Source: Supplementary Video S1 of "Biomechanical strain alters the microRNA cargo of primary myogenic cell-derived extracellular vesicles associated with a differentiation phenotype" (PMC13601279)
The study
The authors isolate primary myogenic cells from the hindlimb muscles of a 13-week-old female C57BL/6 mouse, stretch them cyclically in culture, collect the extracellular vesicles they release, and test these on other myogenic cells.

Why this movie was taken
It is part of the basic check of the identity of the isolated cells, which were enriched by repeated outgrowth and pre-plating and then cultured in serum-depleted differentiation medium. No stretching or vesicle treatment is described for it. It is a single view of living cells in transmitted light, with no fluorescent marker mentioned. It appears to have been filmed off a monitor, whose beige frame is visible at top and bottom; the whole picture shifts between the first and last frames, probably from camera movement. Passage, days in differentiation medium, magnification, frame interval and scale are not given; 246 frames.

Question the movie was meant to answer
How do these cells look and behave after culture in differentiation medium?

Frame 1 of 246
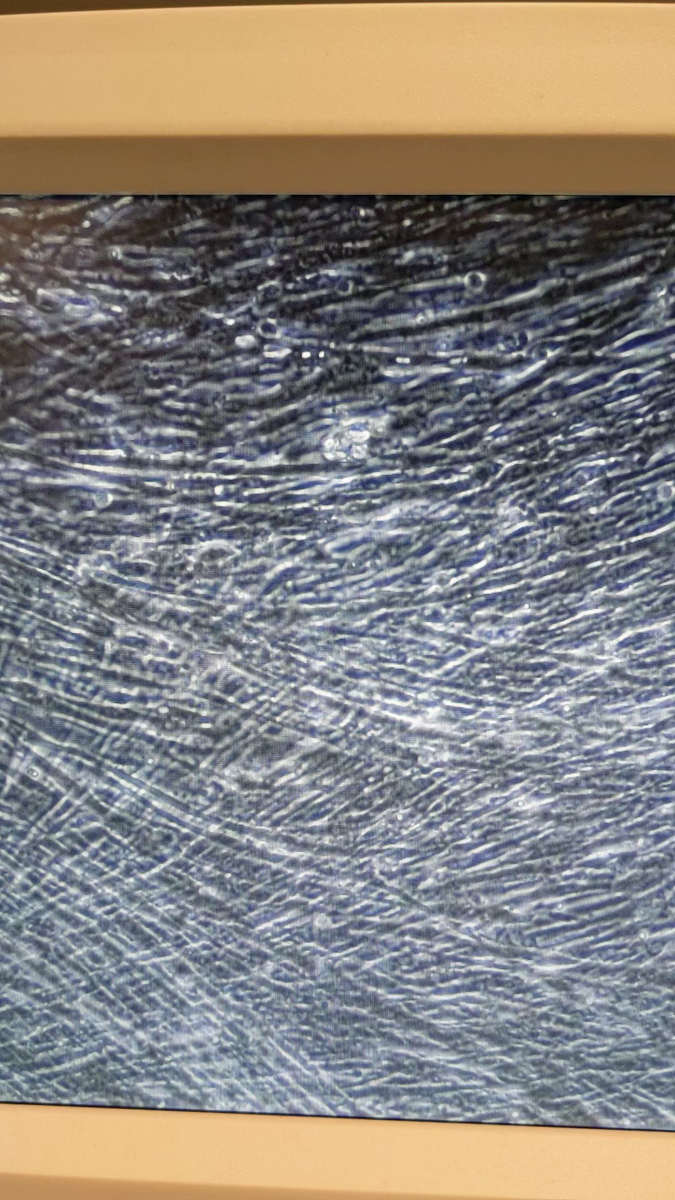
These are myogenic cells from adult mouse hindlimb muscle, descendants of the satellite cells that normally lie quiet beside muscle fibres and repair them. When serum is withdrawn, such myoblasts typically leave the cell cycle, switch on myogenin, align, and fuse into multinucleated myotubes. The myotubes then assemble actin and myosin into sarcomeres, along with the membrane and calcium-store machinery that couples excitation to contraction. In other muscle cultures, mature myotubes can twitch without a nerve, when spontaneous depolarisation releases calcium from the sarcoplasmic reticulum. Movement would therefore be a functional test of identity that a still image cannot give.

The culture is now confluent and strongly ordered: long, thin cells lie side by side in sweeping bands, and in one region two sets cross at an angle, suggesting overlapping layers. Neighbouring elongated cells probably set this alignment by crowding and contact guidance, which also favours fusion. Some of the longer, thicker strands are probably myotubes, but nuclei and striations are not resolved, and crowded fibroblasts can form similar swirls. Scattered round, refractile bodies and one tight cluster probably represent loosely attached or dying cells, which are common after serum withdrawal. Whether any strand contracts cannot yet be judged.

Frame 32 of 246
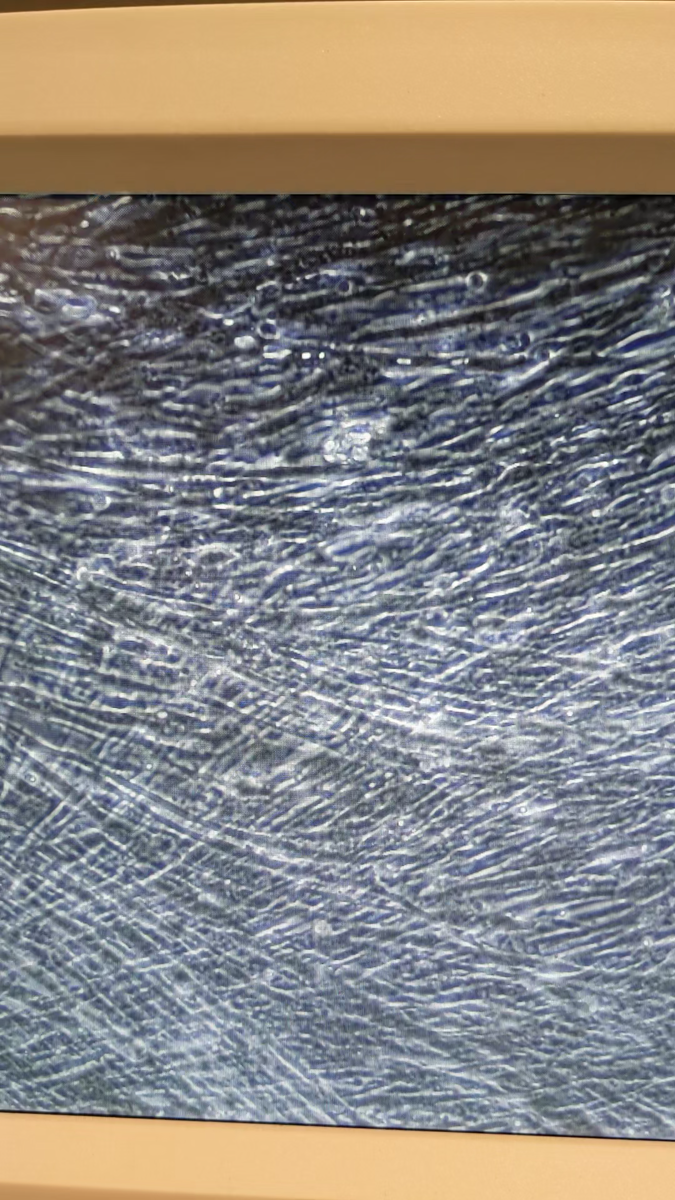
Some strands are already contracting and relaxing on their own, so at least part of this sheet is working muscle. In the first five or six frames, a broad oblique band between the round-cell cluster and the crossing bundles slides back along its length to a position that it then keeps, probably the end of a twitch that began before filming. A patch of strands beyond one end of the row of refractile bodies gives small jerks around frames 9 and 25, a slender strand farther out does so at 11 and 29, and a third, which meets the oblique band, moves and recovers at frames 26 to 30. Each movement is confined to one strand, while its neighbours hardly move.

Brief, reversible, strand-shaped motion is what a myotube should give when calcium release switches on cross-bridges and the calcium pump then clears it; fibroblast traction is far slower. Camera movement shifts everything smoothly and cannot produce it. The excitation itself is inferred, as no voltage or calcium is shown. The rest of the sheet, including the cluster and most of the crossing bundles, keeps its arrangement.

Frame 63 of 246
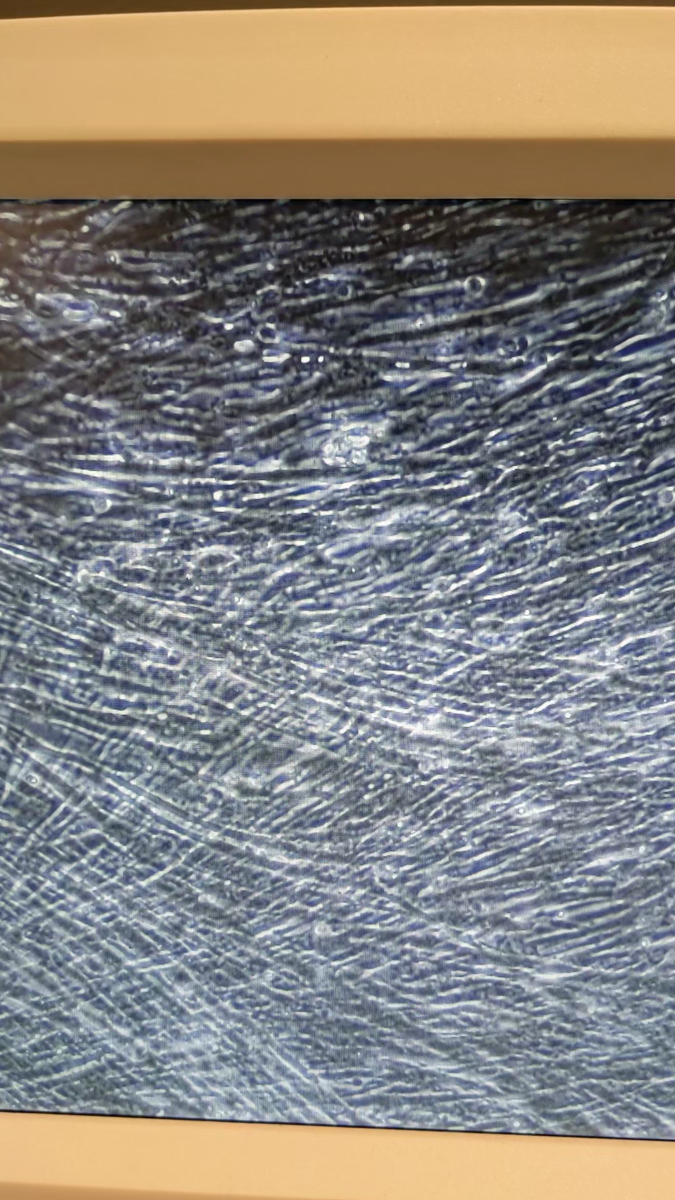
Several myotubes now twitch plainly, each at its own moment. The broad oblique band jerks along its axis at frame 39, by about a fifth to a quarter of a round cell's diameter at its middle, loses most of that shift by frame 41 and is back by about frame 45. A slender strand between the cluster and the refractile row moves at the same frame; a narrow strand running toward the cluster moves just before, at frame 36, and a short strand far from the cluster at frame 47. At frame 49 a long curved strand that converges with the oblique band and sweeps past the cluster twitches too, its converging end pulled along the axis while its far end scarcely moves along it. That difference is shortening.

A jump within a frame or two followed by slower return is the form of a muscle twitch: probably rapid calcium release from the sarcoplasmic reticulum, then re-uptake and cross-bridge detachment. Resting fibroblasts or unfused myoblasts would not do this. Cells beside the active strands shift only slightly, as passive followers. The refractile row keeps its spacing, so its own strand is not contracting here.

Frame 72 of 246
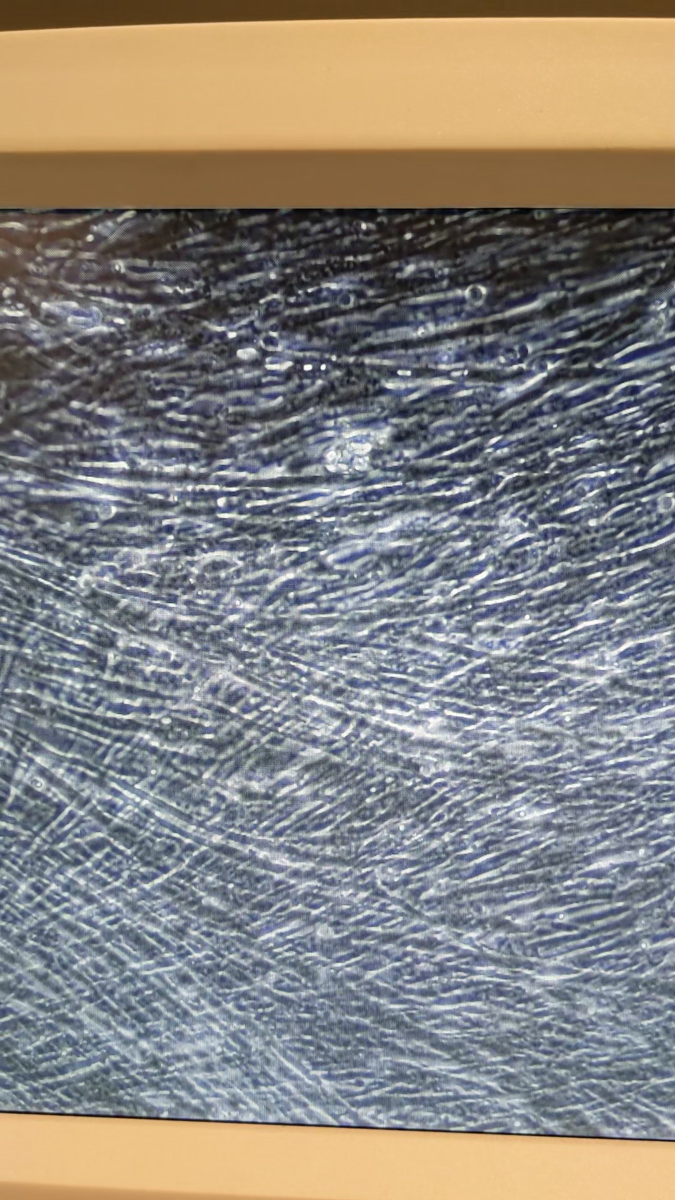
The oblique band twitches a second time, starting at frame 71, 32 frames after its last onset, and frame 72 catches it contracted. The shift has nearly the same size and pattern along the band as before, so the same contractile unit is firing again. A patch of strands beyond one end of the refractile row also jerks at frame 69 and is still displaced at frame 72, and the slender strand that meets the oblique band twitches at frame 64. The upper cells also drift smoothly together with the monitor's edge; that part is camera movement, on top of which the local twitches stand out.

The strands start at different frames and stop at their own borders, unlike the spreading beat of a cardiac sheet. In other work, myoblasts lose the gap-junction protein connexin 43 as they become myotubes (PMC1513252), which would leave each free to fire its own action potential. Probably each active strand here is one myotube or a small mechanically joined bundle. Strands between the cluster and the oblique band shift only a little with the contraction, as cells tugged by an active neighbour should.

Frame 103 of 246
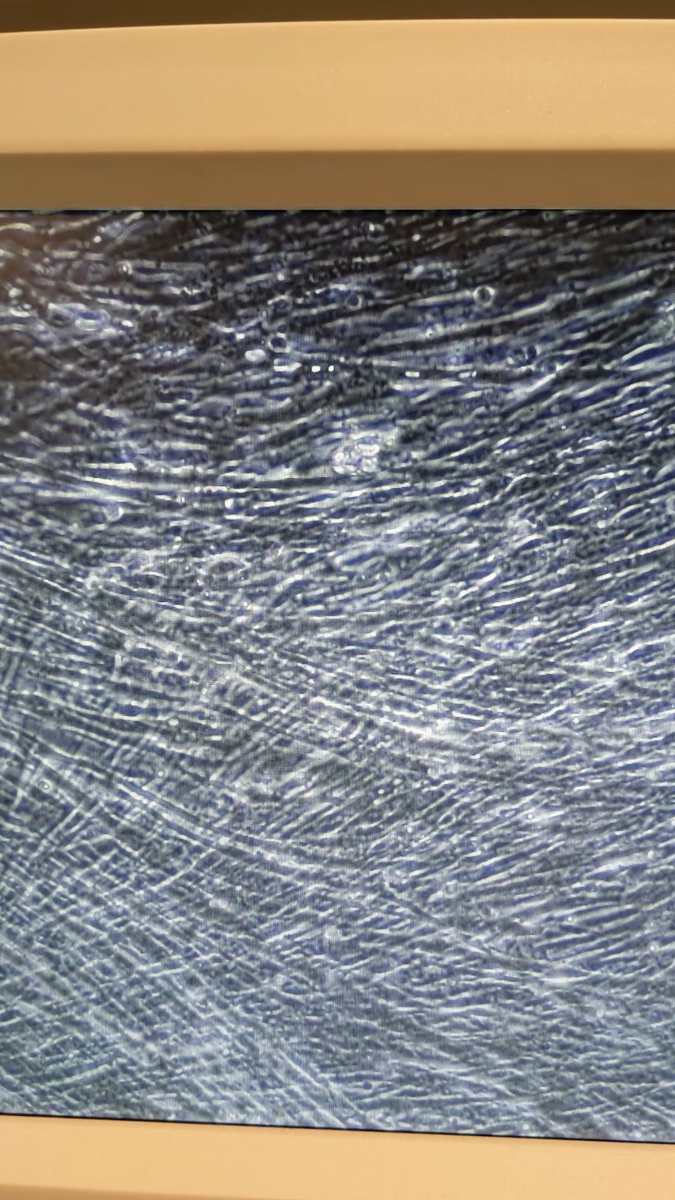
The two bands shown twitching in their own rhythms both relax and fire again. The oblique band recovers by about frame 80, then contracts at frame 101, 30 frames after its previous onset, and frame 103 again shows it pulled along its axis. The curved strand past the cluster twitches at frame 96, 47 frames after its first onset. The narrow strand running toward the cluster fires at frames 79 and 92, and the slender strand between the cluster and the row at frame 74. Meanwhile the row of refractile bodies and most of the crossing bundles stay at rest.

Different intervals in neighbours suggest separate pacemaking: each membrane probably drifts to threshold by itself, with no nerve or common trigger described. In rat myotube cultures, by contrast, spontaneous bursts were often nearly synchronous, although mature myotubes are expected to be independent (PMC5095645). The oblique band moves most in its middle and less toward both ends, so some of its length shortens while the rest is stretched, as expected for a myotube anchored to the dish and to its neighbours.

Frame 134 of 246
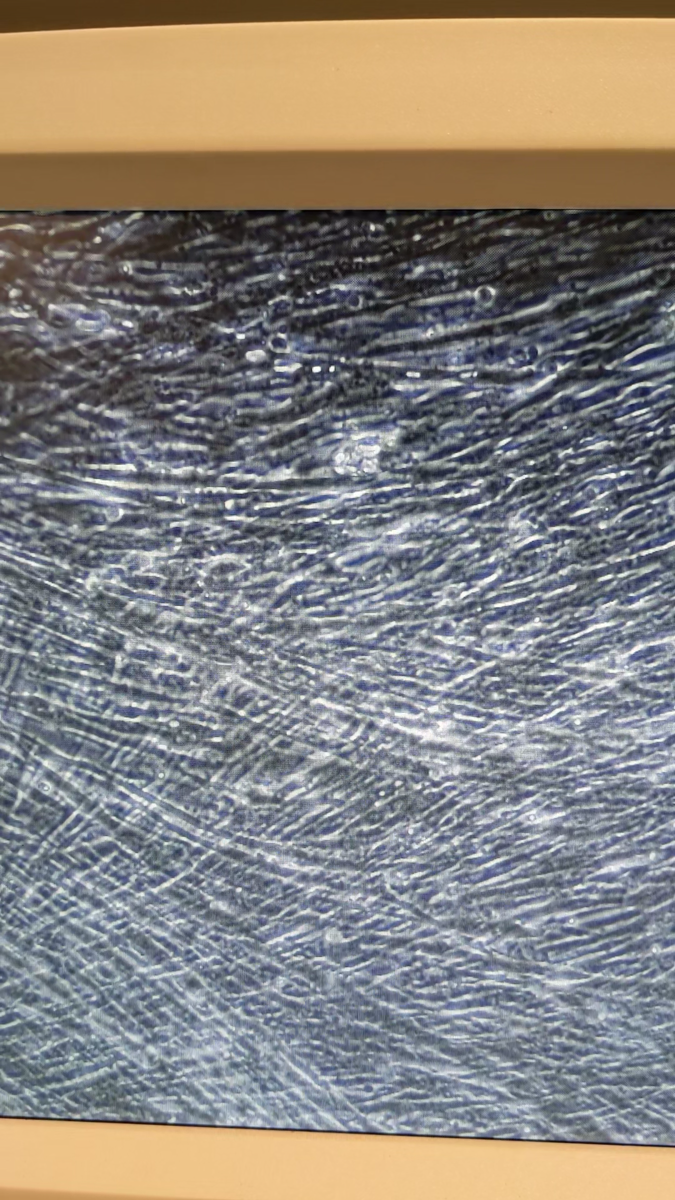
The active myotubes relax, rest, and one of them fires again. The oblique band lengthens back over frames 103 to 109; the slender strand that meets it twitches around frame 106, the one between the cluster and the row at frame 111, the narrow strand running toward the cluster at frame 114, and a strand beyond the row at frame 116. The whole sheet is then still from about frame 119 to 133, before the oblique band jumps at frame 134, 33 frames after its last onset.

The pause shows that rest between twitches is complete: each strand comes back to the same place, so its elastic attachments and the re-lengthening sarcomeres restore the starting form. Low calcium at this stage would let troponin and tropomyosin hold myosin off actin, though calcium is not shown. The near-constant gap between firings of the oblique band points to a regular oscillator, probably in its own membrane or calcium store. A momentary stillness therefore says little about maturity in this culture.

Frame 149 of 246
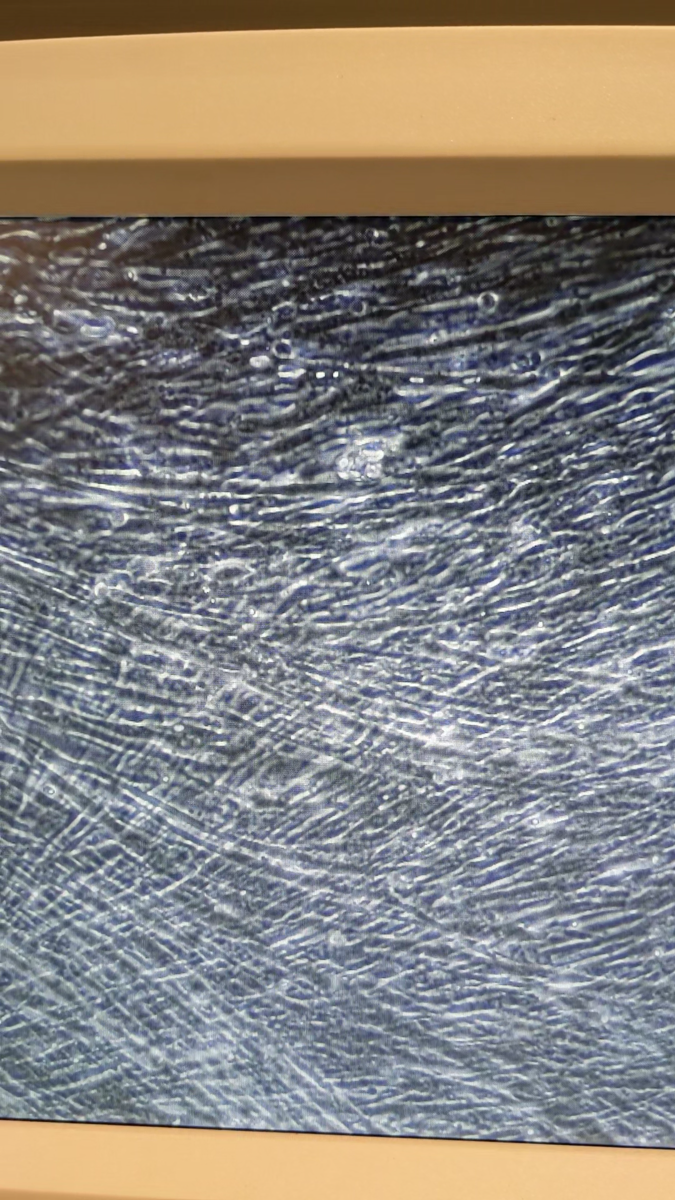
The two largest rhythmic units now fire almost together. The oblique band is contracted at frame 134 and lengthens over the next six frames; the curved strand that converges with it twitches at about frame 136, before the first has fully relaxed, and the narrow strand running toward the cluster follows at frame 137. A strand beyond the row moves at frame 141. Near frame 147 a few fibres inside the crossing bundles shift slightly and recover, so that region is not wholly silent. A small shared step follows the monitor's edge and belongs to the camera.

The near-coincidence is probably chance: the curved strand fired ten frames after the oblique band near frame 49 but five frames before it near frame 96, so their phases are sliding past each other. If one drove the other, by a tug or by current, the lag should be constant. Small pulls nevertheless reach cells beside each active strand. The refractile bodies keep their spacing, so the strand that carries them remains at rest while muscle contracts nearby.

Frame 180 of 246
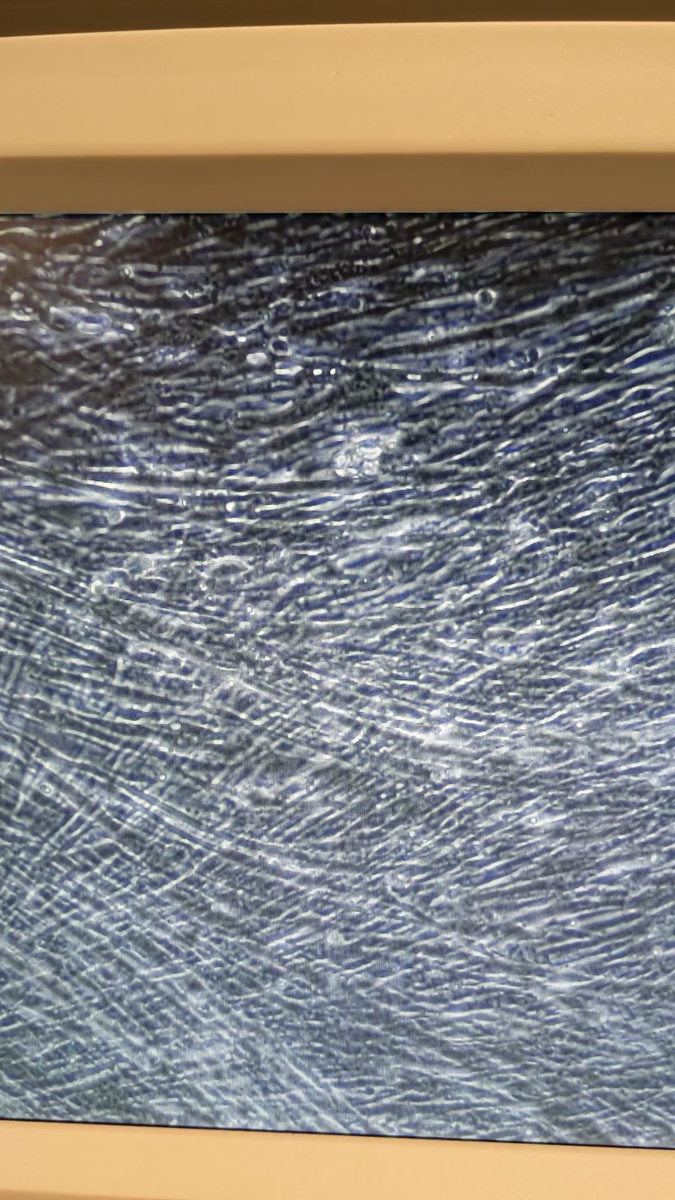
Each active myotube keeps its own beat. The slender strand that meets the oblique band twitches at frame 151, and the strand between the cluster and the row at 161, as does another beyond the row. The oblique band fires at frame 169, 35 frames after its last onset, and the narrow strand running toward the cluster at 170. The curved strand jumps at frame 176, about 40 frames after its last, and is still relaxing at frame 180.

The oblique band's intervals have varied only between 30 and 35 frames, which is regular for spontaneous activity. If the film is ordinary real-time video near 30 frames per second, this band beats about once a second and is nearly back at rest within about a quarter of a second, a speed that fits a muscle twitch. The frame rate is not stated, and the filmed monitor appears to update only every two or three frames, so the true rise may be faster than it looks. Such repeated cycles need sarcomeres with a calcium source and a way to clear it, so some of these cells are functionally differentiated.

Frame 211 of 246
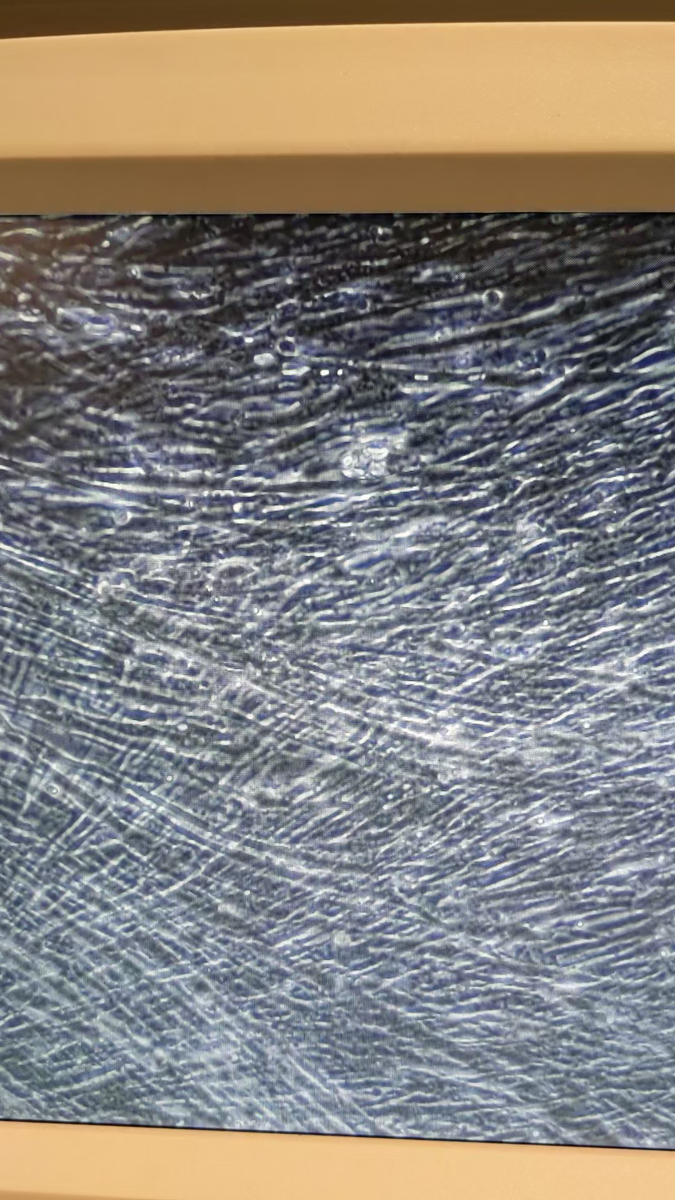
The strand carrying the refractile row contracts for the first time. At frame 186 to 187 the bodies at one end of the row slide along it toward the other end, by about a quarter of a round cell's diameter, while those at the far end hardly move; the carrying strand shortens by roughly 2 to 2.5% along the row and most of that is recovered by frame 189. The row thus does act as a strain gauge. The strands flanking the round-cell cluster shift sideways at the same moment and carry the cluster with them, and it returns with them over several frames, so its round cells are attached to tissue that moves.

Several separate strands move within one or two frames here, which could mean a branched myotube, electrical coupling, or a hard pull on neighbours; the movie cannot separate these. The regular units then continue: the narrow strand fires at frame 197, the oblique band at 204 with the strand that meets it, and a slender strand beside the row at 209. A few fibres in the crossing bundles also move at 204. The smooth slide of the whole sheet along its strands is camera movement.

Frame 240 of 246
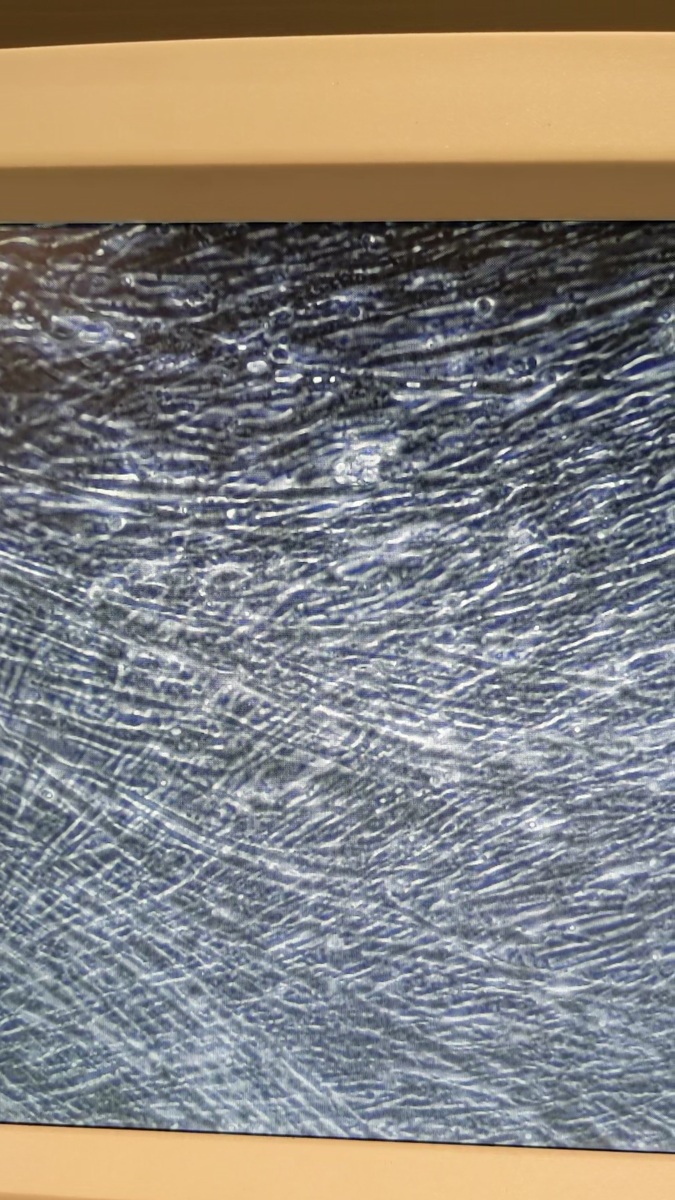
Rhythmic twitching continues, with one unit weaker than before. The curved strand contracts at frame 219, but its shift beside the cluster is about half its earlier size and is held about five frames before it relaxes. This could reflect less calcium released or slower clearance, or a changed load; only a calcium or force readout could tell. The narrow strand running toward the cluster fires at frame 224 and a strand beyond the row at 226. The sheet then rests through about frames 230 to 237.

At frame 239 the oblique band fires again, 35 frames after its last onset, and is still contracted at frame 240. The upper cells also move with the monitor's upper edge over these frames, and that shared part is camera tilt; the band moves well beyond it, and only within its own borders. The refractile row keeps its spacing, so its strand does not repeat the single contraction seen earlier. Less crisp outlines in the round-cell cluster probably reflect blur rather than cells fusing or dying.

